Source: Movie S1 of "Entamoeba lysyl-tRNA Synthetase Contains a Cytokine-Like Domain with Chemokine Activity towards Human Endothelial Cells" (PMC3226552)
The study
The authors examine an EMAPII-like domain at the C-terminal end of two aminoacyl-tRNA synthetases of the parasite Entamoeba histolytica. They compare it with the human cytokine EMAPII in tests on human endothelial cells and monocytes, including migration, binding and calcium assays.

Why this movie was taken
It is the human-cytokine recording in the endothelial calcium assay. Cultured human endothelial cells (HUVEC) are loaded with Fluo-4, a dye that fluoresces more when cytoplasmic calcium rises, and 10 nM recombinant human EMAPII (rhEMAPII) is applied during acquisition. Single panel, spinning disk confocal microscope. Fluo-4 is the only marker mentioned; the display is in false colour, apparently from dark purple (low) to cyan (high), but the paper gives no colour key. Playback is accelerated 10 fold; the frame interval and the moment of addition are not stated, and no clock is printed. Scale bar 7 µm.

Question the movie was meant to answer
Does Fluo-4 fluorescence in HUVEC change during the recording with rhEMAPII, and if so, when, in which cells and how?

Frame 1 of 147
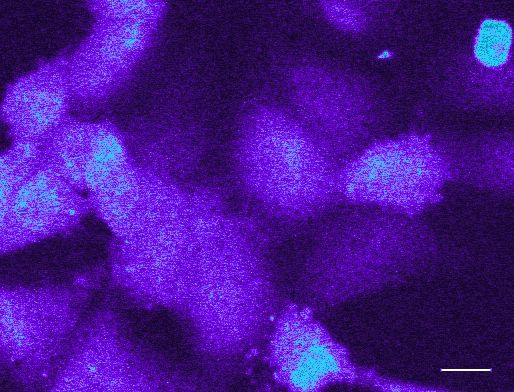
These are human endothelial cells, the type that lines the umbilical vein, here forming an incomplete sheet with cell-free gaps. In endothelium generally, pumps hold resting cytosolic calcium near 100 nM, far below the levels in the ER and outside the cell. Many agonists act through receptors and phospholipase C to make IP3, which opens ER channels; entry across the plasma membrane can then prolong the rise. Calcium in turn regulates contraction, junctions, motility and secretion. The experiment asks whether 10 nM rhEMAPII engages such a pathway; earlier work proposed CXCR3 as an endothelial EMAPII receptor.

The cells probably start near rest, since most show low to moderate, diffuse Fluo-4 signal with no obvious local release site or wave, although one frame cannot exclude ongoing activity or prior addition of the cytokine. They differ widely: broad, spread cells are dim, whereas a few compact cells with knobbly margins are brighter. Because Fluo-4 is not ratiometric, this may reflect dye loading or cell thickness as much as calcium, and the brighter cell centres are probably thicker. The small, intensely bright, compact body is perhaps a rounded, damaged cell or a fragment. Each cell's own starting signal is therefore the baseline for judging a response.

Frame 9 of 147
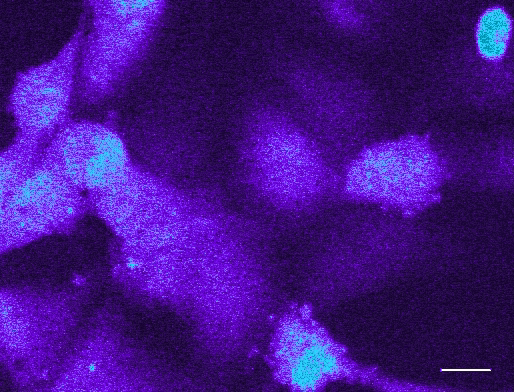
The endothelial cells show no clear calcium response yet: no cell flashes, no wave crosses the sheet, and Fluo-4 signal mostly flickers around each cell's own baseline. An IP3-driven release would normally brighten the cytosol well beyond this. If rhEMAPII is already present, it has not produced a visible rise. The cells may equally still be unstimulated.

The last step is different. The broad, spread cells in the middle fade together, while the compact, thicker cells in the cluster keep or sharpen their signal, and the small bright body changes outline and position. A shift in focal plane explains this opposite behaviour better than calcium falling in some cells and rising in others; fluid addition could cause it, but that is a guess. It also supports cell thickness as part of the starting differences.

In the cluster, the boundary between the rounded cell and its elongated neighbour becomes clearer, first gradually and then abruptly, so slight retraction may be mixed with the refocusing.

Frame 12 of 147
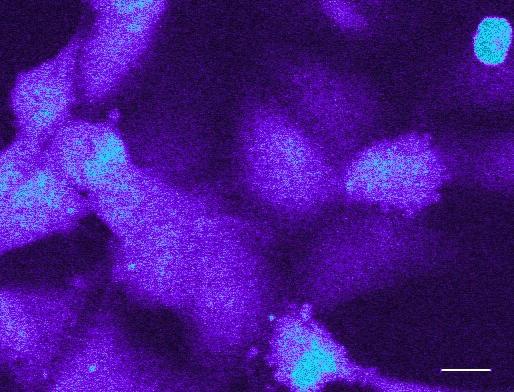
The endothelial cells recover their Fluo-4 signal together, but this is not yet a convincing calcium response. The broad cells in the middle regain most of the brightness they had just lost, step by step, while the rounded cell in the cluster holds its level and blends back into its elongated neighbour. This reversal fits the focal plane drifting back, and it weakens my earlier suggestion of retraction there.

Focus may not explain everything: the compact cell with knobbly margins and the tailed cell also brighten slightly, and both end a little above where they started. A small calcium rise shared across the sheet could be starting underneath, perhaps as the cytokine reaches all the cells at once. However, the gain is modest and diffuse, with no cell leading and no wave or release site, so a later rise above the starting level is needed to tell.

The small bright body settles back toward its earlier position while its neighbours stay in place, so it is probably loosely attached.

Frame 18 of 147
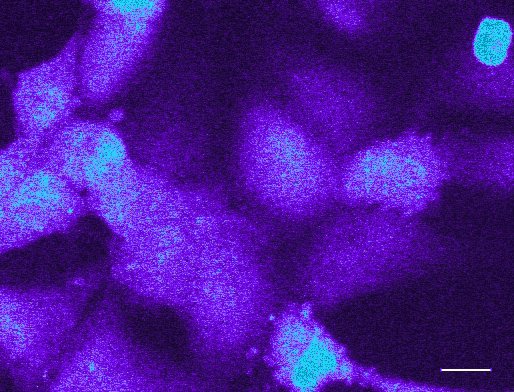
The endothelial cells now show the shared rise I was looking for: Fluo-4 signal creeps upward in nearly all of them, and many now stand above their starting level. The dim, spread cell below the middle gains most for its size, the oval cell, the tailed cell and its tail, and the elongated cells also climb, and the elongated cell at the top develops a concentrated bright patch. The compact knobbly cell gains only slightly. Continued recovery of focus can explain part of this, but flat cells are passing their own starting brightness while thick cells gain too, which refocusing alone explains less well. A small, graded calcium rise, perhaps set off by the cytokine or by the disturbance that moved the cells, is therefore plausible. It remains diffuse, with no wave or abrupt release.

On the rounded cell of the cluster, the small surface knob becomes rounder and its link to the cell fades. It may be a membrane bleb, but refocusing could give the same appearance. The small bright body now holds nearly still, suggesting that whatever disturbed it has eased.

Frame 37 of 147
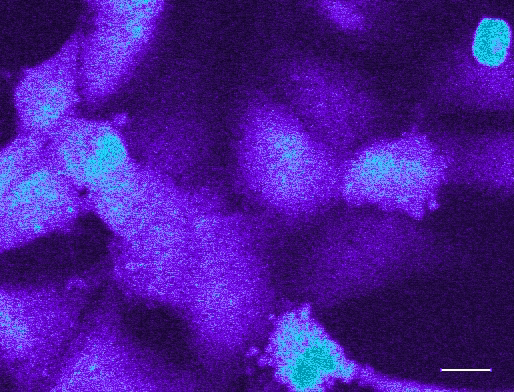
The endothelial cells reach a slightly raised plateau rather than a full calcium response. The compact, knobbly cells gain Fluo-4 signal, most clearly the one with the long tail, and the rounded cell strengthens through its body and bright cap; most of this gain comes early and then levels off. The oval cell and the broad cells change little.

Two cells behave differently. The dim, spread cell between the knobbly cells fades within about ten frames, back to its starting level, and the elongated cell at the top loses its concentrated bright patch. When the focal plane jumped earlier, all the flat cells and thin edges faded together; here the other flat cells hold or gain, so refocusing is a poor explanation. Small, brief calcium rises confined to these two cells are more likely, though a change in cell shape is possible.

The knobbly cell nearer the middle shows a new small bump on its margin. It is probably a bleb, in which cortical contraction pushes membrane off weakened actin, though refocusing could also reveal it. Blebbing alone is not evidence of an EMAPII response.

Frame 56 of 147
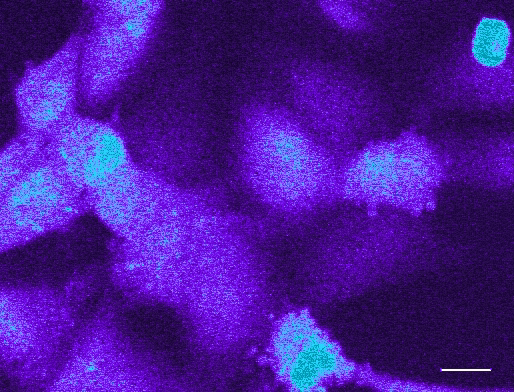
The endothelial cells still show no calcium response. Fluo-4 signal stays within flicker or drifts slightly down in the knobbly cell nearer the middle and the lower part of the broad cells, with no flash, wave or release site. The earlier gain in that knobbly cell has therefore not built into a rise. Slow focal drift or dye bleaching could explain the fading. Either rhEMAPII has not yet arrived, or it is not mobilising enough calcium to see.

What changes is the cell edge. The same knobbly cell pushes out a short, narrow projection from its lower margin about midway through the interval, and the projection then persists. The earlier bump beside it remains, so local membrane remodelling fits better than refocusing. It is probably a small bleb or an actin-supported protrusion; Fluo-4 cannot tell which. It forms without a visible local calcium rise.

On the rounded cell of the cluster, the knob narrows late into a thin spike, which weakens my reading of a simple bleb.

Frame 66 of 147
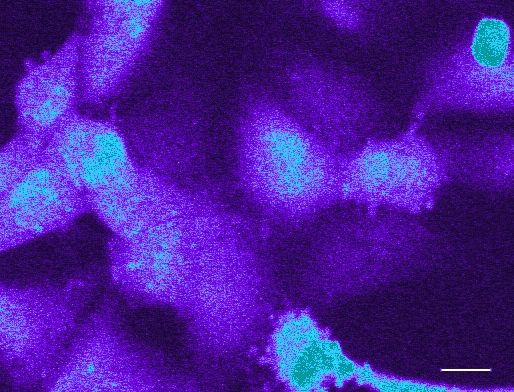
The endothelial cells now show their first clear calcium response, starting in individual cells rather than across the whole sheet. The knobbly cell with the long tail leads: Fluo-4 signal climbs within about five frames all along its neck and tail, with no front moving through them, peaks near frame 63 and has just begun to ease. Its thick body, in contrast, rises only gradually. A thin process has much membrane for its volume, so calcium entry or release probably fills it faster than the body.

The cell beneath the small bright body follows, rising most steeply at the end, while the oval cell and one patch of the broad cells, next to the cell-free gap, brighten late. This staggered order would fit rhEMAPII triggering store release or calcium entry at different thresholds, but the time of addition is unknown. Refocusing toward flat regions explains it poorly, because the dim spread cells barely change and the other knobbly cell keeps its level and lower projections.

The thin process joining that knobbly cell to its brightening neighbour was already faintly present, so it has probably gained signal rather than newly grown. The uppermost cell of the cluster pushes out small knobs, probably blebs, without a brightening beyond its own flicker.

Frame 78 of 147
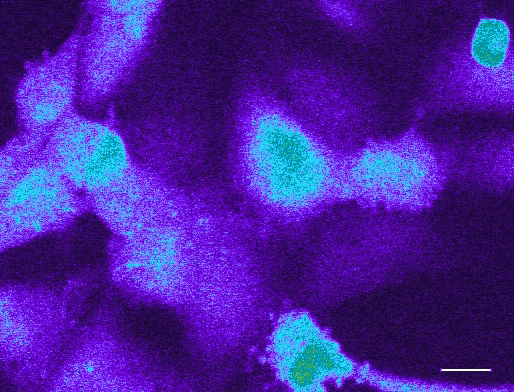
The oval endothelial cell in the middle now gives the strongest candidate calcium response. Its Fluo-4 signal rises in two steps, pausing briefly midway and then climbing steeply at the end, well above its earlier level. With no wave or local release site, this looks like a graded rise of the whole cell rather than one abrupt store discharge. The patch of the broad cells beside the gap, the rounded cell and the lower cell of the cluster gain less, and the knobbly neighbour begins to brighten at the end.

The early responders recover. The cell beneath the small bright body reaches its peak near frame 70 and then dims steadily, a transient that pumps are probably clearing; the small bright body brightens and fades with it, mostly on the overlapping side, so it probably just adds light from the cell beneath. The tail and neck of the tailed cell lose signal at the same time, while its thick body keeps rising.

Thin parts fading as thick parts brighten could suggest an upward focal shift, but the dim, spread cells hold their level throughout. Separate calcium time courses in thin tail and thick body therefore fit better. Linking all this to rhEMAPII still requires the addition time.

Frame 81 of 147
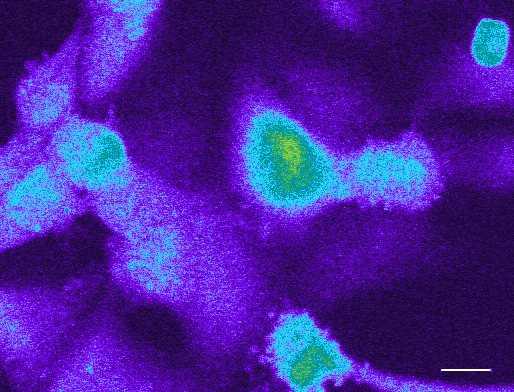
The oval endothelial cell carries its calcium rise further, and this is now clearly a response of individual cells. Its Fluo-4 signal climbs at every step and has not peaked. The highest levels spread outward from the middle of the cell. That need not mark a release site: the cell is probably thickest there, and calcium entering the nucleus could add to it. A steady climb without a flash fits continuing release or entry outpacing the pumps.

The knobbly neighbour brightens modestly across its body and the bridge between them. It may be responding independently or receiving IP3 or calcium through gap junctions, though blurred light from the oval cell could add to the bridge.

The thick body of the tailed cell barely changes and the rounded cell gains only a little, so focus alone explains the oval cell poorly. The tail fades slightly further. A faint process below the oval cell was already visible before this climb, so any brightening there is probably signal within an existing process rather than new growth.

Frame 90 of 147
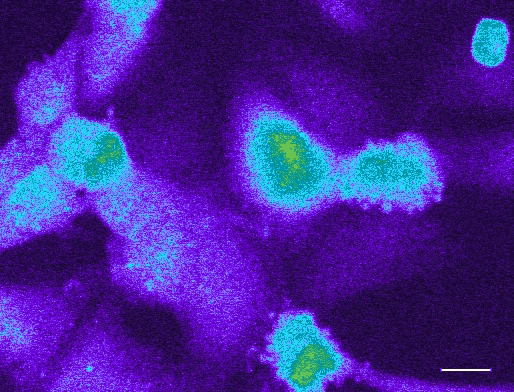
The oval endothelial cell's calcium rise peaks near frame 84 and then reverses. Its Fluo-4 signal climbs for about three more frames, then falls back to just below its level at the start, still well above its earlier baseline. This makes it a slow transient: pumps into the ER and out of the cell, perhaps with weakening release or entry, are probably now winning.

Its knobbly neighbour keeps up the rise it had already begun, brightening across the whole body while the oval cell peaks and turns down. No front crosses the bridge, which brightens and dims with the oval cell, and blurred light from the fading cell cannot explain the later gain. Gap-junction coupling or an independent, slower response both remain possible.

Other cells are also changing over. The thick body of the tailed cell peaks near frame 88, long after its tail, while the rounded cell in the cluster starts to climb faster through both body and cap. Because body and cap rise together, a calcium response fits better there than refocusing.

Small knobs sharpen along the knobbly neighbour's lower margin as its signal climbs. Calcium-driven actomyosin contraction could promote blebbing, but it blebbed earlier without such a rise.

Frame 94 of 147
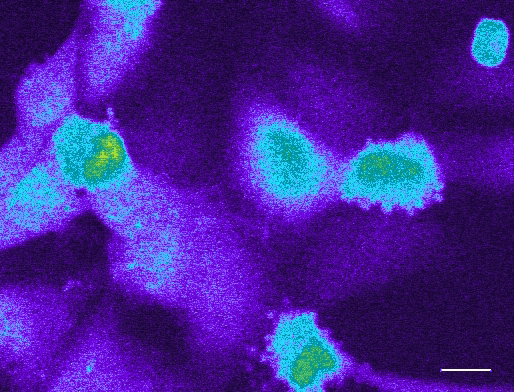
The calcium response keeps passing from cell to cell in time: the oval endothelial cell recovers while two others climb. Its Fluo-4 signal falls at every step across the whole body, now below where it began this interval, so calcium removal is outpacing release and entry. A slow decline without rebound fits a single prolonged transient so far, rather than an oscillation.

The knobbly neighbour keeps rising, gradually and then most clearly at the end, as the bridge between them dims. Calcium simply flowing across that bridge is therefore a poor explanation; a delayed response of its own, or earlier IP3 spread, remains possible.

The rounded cell in the cluster also rises steadily through its body and, slightly faster, its cap, so this is a calcium rise of the whole cell, while its neighbours in the cluster hold or dip slightly. Upward focus could still exaggerate these opposite changes, but the tailed cell's thick body dims slightly instead of brightening, as a cell just past its peak would. Staggered timing suggests cell-by-cell thresholds, but does not itself show that rhEMAPII is the trigger.

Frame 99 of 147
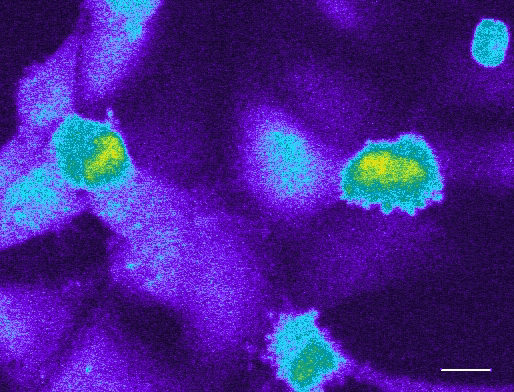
The knobbly endothelial cell now mounts a calcium rise that rivals the oval cell's. Its Fluo-4 signal climbs at every step, most steeply mid-interval and less at the end, so it may be nearing a peak. The margin brightens along with the centre, with no front entering from the oval cell, which fits release or entry throughout the cytosol. The higher central signal, slightly stronger on the side facing the oval cell, could reflect a thick, nucleus-containing region as well as calcium.

The oval cell keeps recovering steadily, as expected when pumps bring calcium back toward rest. The two cells are therefore out of phase, each probably running its own slow transient. The rounded cell keeps rising while the tailed cell's body dims modestly and the patch of the broad cells beside the gap fades; a focal shift cannot easily explain all of these.

The knobbly cell's outline and marginal knobs barely change despite the large rise, which weakens my suggestion that calcium-driven contraction promotes its blebbing.

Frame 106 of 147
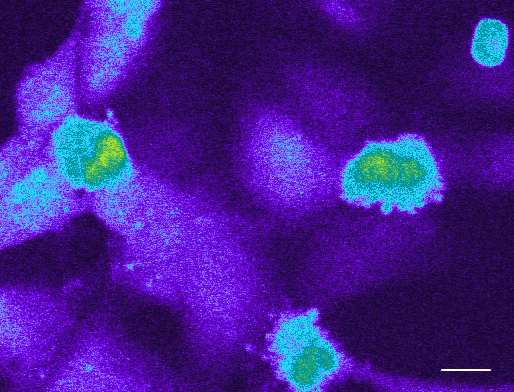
The knobbly endothelial cell passes its calcium peak and begins to recover, so its response is also a slow transient. Its Fluo-4 signal holds briefly near the maximum, then falls steadily in both margin and centre, without a retreating front. As in the oval cell earlier, removal by ER and plasma membrane pumps has probably overtaken release and entry throughout the cytosol. The oval cell keeps fading, with its bright core almost gone, and neither cell shows a second rise.

The rounded cell's cap also dims modestly, so its rise may have peaked at about the same time. Shared focal drift or bleaching could add to these falls, but the other cells of the cluster largely hold their level and the tailed cell's body changes little, so cell-by-cell recovery fits better.

The knobbly cell keeps its outline and marginal knobs as its signal falls, which again separates blebbing from calcium level. The sequence fits brief, staggered responses to rhEMAPII, but spontaneous transients remain possible.

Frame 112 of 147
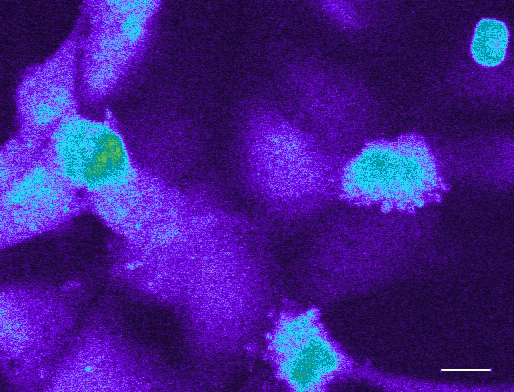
The knobbly endothelial cell continues its recovery, losing Fluo-4 signal at every step in margin and centre alike, until its high central region is almost gone. This whole-cell decline, with no retreating front or second rise, fits SERCA and plasma membrane pumps lowering cytosolic calcium once release or entry has weakened. Its marginal knobs persist. The oval cell fades only slightly and is now dim and diffuse, as expected late in a recovery when less calcium remains to clear.

The rounded cell dims steadily through body and cap, so its rise was also a transient, peaking close to the knobbly cell's. Its border with the elongated neighbour is still distinct because it remains the brighter of the two. The tailed cell's body dims as well, and its tail does not brighten, so thick and thin parts are not moving in opposite directions as in a focal shift; falling calcium in several cells fits better. The knobbly cell loses far more signal than the tailed cell. No new cell starts a clear rise, so the staggered responses appear to be subsiding.

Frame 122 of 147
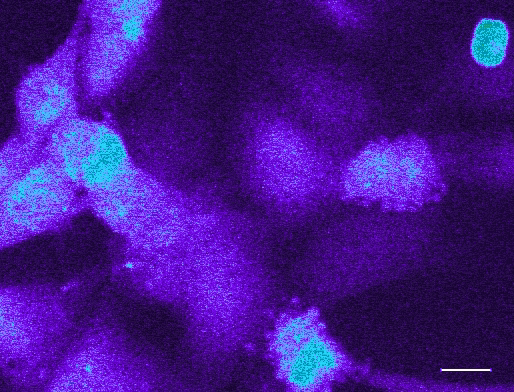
The last responding endothelial cells are now returning toward rest. The rounded cell in the cluster recovers most clearly: Fluo-4 signal falls through its cap and body, fastest early in the interval and more slowly later. The knobbly cell follows a similar course, losing its bright centre quickly and then only slowly. Such slowing fits SERCA and plasma membrane pumps clearing calcium more slowly as it nears rest, with little release or entry left to oppose them.

The tailed cell's body also dims throughout, so its long elevation is ending. General bleaching explains these falls poorly, because the small bright body, the oval cell and the broad cells largely hold their level. Refocusing may contribute in thick cells.

The tailed cell gains a small knob on its upper margin, probably a bleb, as its signal falls. No cell shows a second rise, so repetitive oscillations remain unsupported.

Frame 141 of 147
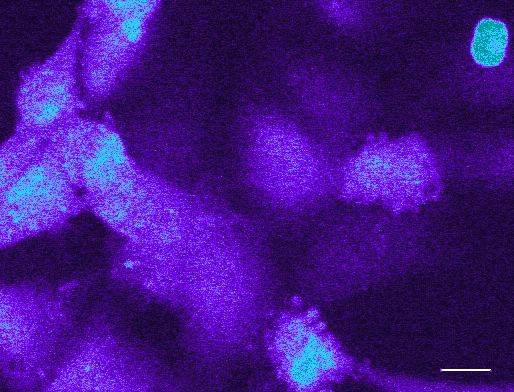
The endothelial cells settle toward resting calcium, and no new transient begins. The knobbly cell loses a little more Fluo-4 signal early, then stays nearly flat, while the oval cell remains dim and steady. Such plateaus fit pumps once again balancing a small resting leak. Their staggered rises therefore ended as single, slow transients, with no second peak so far.

The rounded cell's cap keeps dimming gradually, nearing its level at the start of the recording. Its border also blends into the elongated neighbour, as it did before it brightened, which the loss of its extra calcium signal can explain; refocusing may add to it. The lower cell of the cluster holds or slightly strengthens its signal, which argues against general bleaching. The tailed cell's centre fades slowly to about its starting level but stays brightest among the spread cells, perhaps because it is thick.

Small knobs become more distinct on the upper margins of both knobbly cells, probably blebs, while calcium is low or falling. This again suggests that blebbing does not follow the calcium transients.

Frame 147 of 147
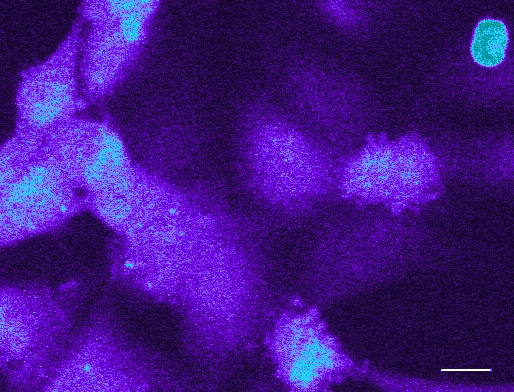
The endothelial cells stay near their late, low-calcium state, and no new transient starts before the recording ends. The oval cell and its knobbly neighbour only flicker in Fluo-4 signal, so calcium removal and the resting leak are probably close to balance. The tailed cell keeps a bright centre, but it is now no brighter than at the start, which fits a thick cell body rather than continuing calcium elevation. Thin edges, flat cells and the tail end dimmer than they began, probably because the focal plane has slowly risen.

The small knobs on the tailed cell's upper margin become less distinct. They may be blebs retracting as the actin cortex rebuilds, or they may be slipping slightly out of focus.

Over the whole movie, Fluo-4 signal rises late and out of step in a subset of cells, first the tail of the tailed cell and the cell beneath the small bright body, then the oval cell, and last the knobbly cell and the rounded cell, each with one main transient and without a travelling wave between cells. That is compatible with rhEMAPII acting at different cell thresholds, but without a stated addition time or an untreated control, spontaneous activity remains possible.

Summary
Endothelial cells keep resting cytosolic calcium low with ER and plasma membrane pumps. Agonists raise it by IP3-driven store release and calcium entry, and Fluo-4 reports the balance. Times are frame numbers, because the movie gives no clock.

At frames 8–9 the focus and the loosely attached bright body jump, and flat cells fade briefly. Fluo-4 signal then creeps up in most cells to a slightly raised plateau by about frame 30; a dim, spread cell rises and falls back within this period.

Large responses begin near frame 57. The thin tail of the tailed cell brightens along its whole length at once and peaks near frame 64; the cell beneath the small bright body peaks near frame 70. The oval cell climbs from about frame 65, peaks at 84 and has recovered by 106. The tailed cell's thick body peaks only near frame 88, about when the lower cell of the cluster and a patch of the broad cells peak more weakly. The knobbly neighbour climbs slowly from about frame 77, then steeply, and peaks at 99; the rounded cell peaks near 101. Nearly all are back near their starting level by frame 147. No wave crosses the sheet.

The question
Yes, Fluo-4 fluorescence changes in HUVEC during the recording, with clear transients only in a subset of cells. Each has one main rise lasting tens of frames, with peaks spread from about frame 64 to 101. Several flat cells show no large transient. The colour scale is not calibrated, so heights cannot be read as calcium concentrations.

The movie answers when, where and how in frame numbers, but not in real time. It answers only partly whether rhEMAPII is the cause. The jump at frames 8–9 may mark its addition. The companion movie with the parasite's EMAPII-like protein shows a similar jump at frame 2, then a slow gain, then staggered transients from about frame 46. The delay is thus about 45–50 frames in both, which favours a stimulus over chance, but this is an inference, and neither recording is an untreated control.

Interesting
First, touching cells respond out of phase. The oval cell has nearly recovered when its knobbly neighbour peaks, and the rounded cell stands out from its elongated neighbour only while its calcium is high. In HUVEC given histamine, single cells and monolayers show a rapid rise and slow decay, with few oscillating (PMC4873241); the slow, graded rises here differ. Weak gap-junction coupling or different thresholds could explain the spread. I am confident of the timing, not the cause; gap-junction blockers and a rhEMAPII dose series would help.

Second, within one cell the tail peaks about 25 frames before the thick body. Flat cells elsewhere hold their level, so focus is unlikely to explain it. A high surface-to-volume ratio could let entry fill, and pumps empty, the tail faster. I am moderately sure; removing outside calcium would test it, and would also check that tail and body are not two overlapping cells.

Third, the latency is long for a directly coupled receptor. Slow mixing of the cytokine, gradual IP3 build-up or a released secondary messenger could cause it. My confidence is low; a recorded addition time, a buffer-only addition and blocking CXCR3, a proposed EMAPII receptor, would distinguish these.

